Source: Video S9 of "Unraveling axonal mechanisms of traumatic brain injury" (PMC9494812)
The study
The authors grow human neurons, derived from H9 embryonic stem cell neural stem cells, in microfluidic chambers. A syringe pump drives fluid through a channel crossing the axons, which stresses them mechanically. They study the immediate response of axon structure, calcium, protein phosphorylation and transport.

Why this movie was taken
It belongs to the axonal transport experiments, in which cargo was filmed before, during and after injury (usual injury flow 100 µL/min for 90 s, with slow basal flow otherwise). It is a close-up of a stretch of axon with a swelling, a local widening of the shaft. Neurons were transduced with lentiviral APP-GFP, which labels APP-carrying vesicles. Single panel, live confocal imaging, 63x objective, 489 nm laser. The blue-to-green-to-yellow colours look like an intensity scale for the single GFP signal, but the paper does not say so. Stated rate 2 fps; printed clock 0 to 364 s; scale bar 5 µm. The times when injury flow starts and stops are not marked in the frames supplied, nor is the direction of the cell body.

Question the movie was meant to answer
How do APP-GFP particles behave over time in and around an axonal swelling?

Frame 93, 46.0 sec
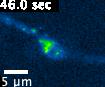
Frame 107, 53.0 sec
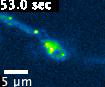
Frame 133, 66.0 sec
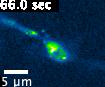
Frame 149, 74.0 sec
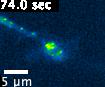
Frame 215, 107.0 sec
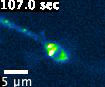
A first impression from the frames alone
Different APP carriers park at nearly the same place before the swelling, suggesting a fixed docking or obstacle site. Seen: one carrier parks here at about 38-80 s, a second from about 157 to 250 s, and another stands about 2 µm short of the cluster at 359-364 s. The field positions are within roughly a micrometre of each other, although the swelling itself shifts. Inference: the stall belongs to a site on the shaft, not just to one faulty carrier. It could be a microtubule end or break, an actin patch, a docked organelle, or an adhesion that also anchors this shaft. The last carrier might be the second one seen again.

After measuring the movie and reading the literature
Two cargo packets pause near one spot
In one axon, two bright APP cargo packets paused at almost the same place in the picture just before a swelling, but three others (probably four) crossed that place without a visible stop and cargo also paused at many other places nearby, so a fixed docking site or obstacle is not shown.

The test that would decide this could not be run: the shaft carries no rigid fiducial and no cytoskeletal marker, and the paper's other transport movies (0 of 3 measurable) are covered by tracking overlays. All counts below come from one axon.

The observation holds in part. Two of the three claimed stalls are secure. One bright APP-GFP carrier stands near 7.1 um from the left edge at about 36-80 s, another near 7.15 um from 157 s. The second drifts back to about 6.4 um and fades by 268 s. The third sighting is crisp only at 359 and 360 s, between defocused frames.

The step to a fixed site is not supported. First, automatic detection found pauses of at least 8 s near 0.9, 2, 3, 4.5, 5, 5.8, 6.5 and 7.1 um; close coincidences were no more frequent than uniform placement gives (14 against 10.2, p = 0.13). That test is rough, as single carriers were split. Second, the axon moved. Measured from the swelling's proximal edge, the stalls lie 2.0-2.5 um and about 1.2 um away. The swelling shrank meanwhile, and a swaying side spike gives closer agreement, so a shared shaft site is neither shown nor excluded. Third, three carriers (196-198, 218-223 and 248-251 s), and probably a fourth (180-185 s), cross the occupied position without a visible stop. A general obstacle is unlikely; a stop under one second could be missed.

Several measurements favour a site. The two stalls agree to about 0.2 um along the field axis, another carrier lingers there for some 3 s at 157-159 s before running backward, an automatic pause at 6.58 um (84-144 s) lies close by, and pauses are denser at 5-7 um than at 3-5 um. Two stops against three or four crossings is a share that a leaky site could give.

The second stall is not clearly a carrier halted on its way in. At 155-157 s a bright object moves backward from the cluster edge and meets a dimmer one from the left; one runs back out of the field and one stays. Their identities cannot be resolved.

The source paper reports APP transport through swellings without interruption, shows one passage from what appears to be this axon, and counts 19.2% of particles as stationary. Nothing I read there maps pauses. Positions where some vesicles pause and most pass are known at microtubule ends in worm axons (PMC7873188), from many events per site. Ordinary intermittent transport is the best explanation (about 65%); a leaky microtubule-end site remains possible (about 22%) but its cause is untested.

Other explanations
1. A fixed partial pause site such as the end of one microtubule in a bundle, where some carriers stop and others pass (about 22%). For: field coincidence, the brief third lingering at 157-159 s, and passing plus pausing at one position, as PMC7873188 describes. Against: that work needed at least 10 passes and 5 pauses per site, here 3-4 passes and 2 secure pauses; other positions recur too; carrier 2 drifts 0.7-0.8 um upstream by about 250-268 s while the swelling edge moves about 0.1 um. No marker: cause untested.
2. A general obstacle, blockage or narrow neck (about 3%). Against: 3-4 of 3-4 later carriers traced to the occupied spot cross it at about 1-3 um/s.
3. Cargo-cargo encounter as the main cause (about 8%). For: at 155-157 s a bright object moves backward from the cluster edge (8.1, 7.8, 7.2 um) while a dimmer one sits at 6.4-6.7 um after coming from the left at 144-153 s; they overlap at 157-159 s, then one leaves backward (5.5 um at 160 s, about 4 um at 162 s, off the left by 180 s) and one stays. Which stayed cannot be told, so carrier 2 may have come out of the swelling. Against: 0 of 1 for carrier 1, which shows no such encounter; 3-4 later carriers met carrier 2 and went on.
4. Focus artefact as sole cause (about 2%). For: focus changes are frequent (132, 149-154, 211-215, 243-244, 354-358 s), the shaft dims over time and the neck is often dim. Against: spots hold still in sharp frames and moving carriers are seen on both sides.

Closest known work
Nearest opened: PMC7873188: synaptic vesicle precursors in C. elegans pause at fixed positions taken as microtubule ends while most vesicles cross them; long-stalled vesicles also sit at some positions. Same: pausing and passing at one location. Differs: many events per site, sites tied to microtubule ends by earlier work, uninjured worm axon. Left as new: only the setting, a human axon beside an injury swelling, with two stalls and no mapped site.
PMC6823667 (opened): review; stationary cargo and actin-rich regions (citing Sood 2018) act as local stall places, and cargo can get round them. Differs: no injury swelling, and here no build-up at the parked carrier.
PMC4695265 (Che 2016, cargos slow when crossing stationary organelles): could not be opened; title only, from that review's reference list.
PMC9580075: abstract seen in search only; APP transport impairment in human neurons after mild injury.
PMC9494812: source paper, opened.

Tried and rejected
Shaft registration by the side spike: it sways, offsets 0.9-2 um, too loose. Registration by the swelling edge: disagreement of 0.8-1.3 um, but the swelling deforms, so this alone does not refute a site. Coincidence test on linked pauses: not significant, but linking fragments single carriers, so it cannot rule a site out. Kymographs of S8, S10 and S11, raw or with coloured overlay masked: overlay and bending prevent measuring recurrence. Exactly repeated frames: none between consecutive kept frames, minimum difference 4.3 grey levels. Colour was treated as a monotone single-channel scale, an assumption.

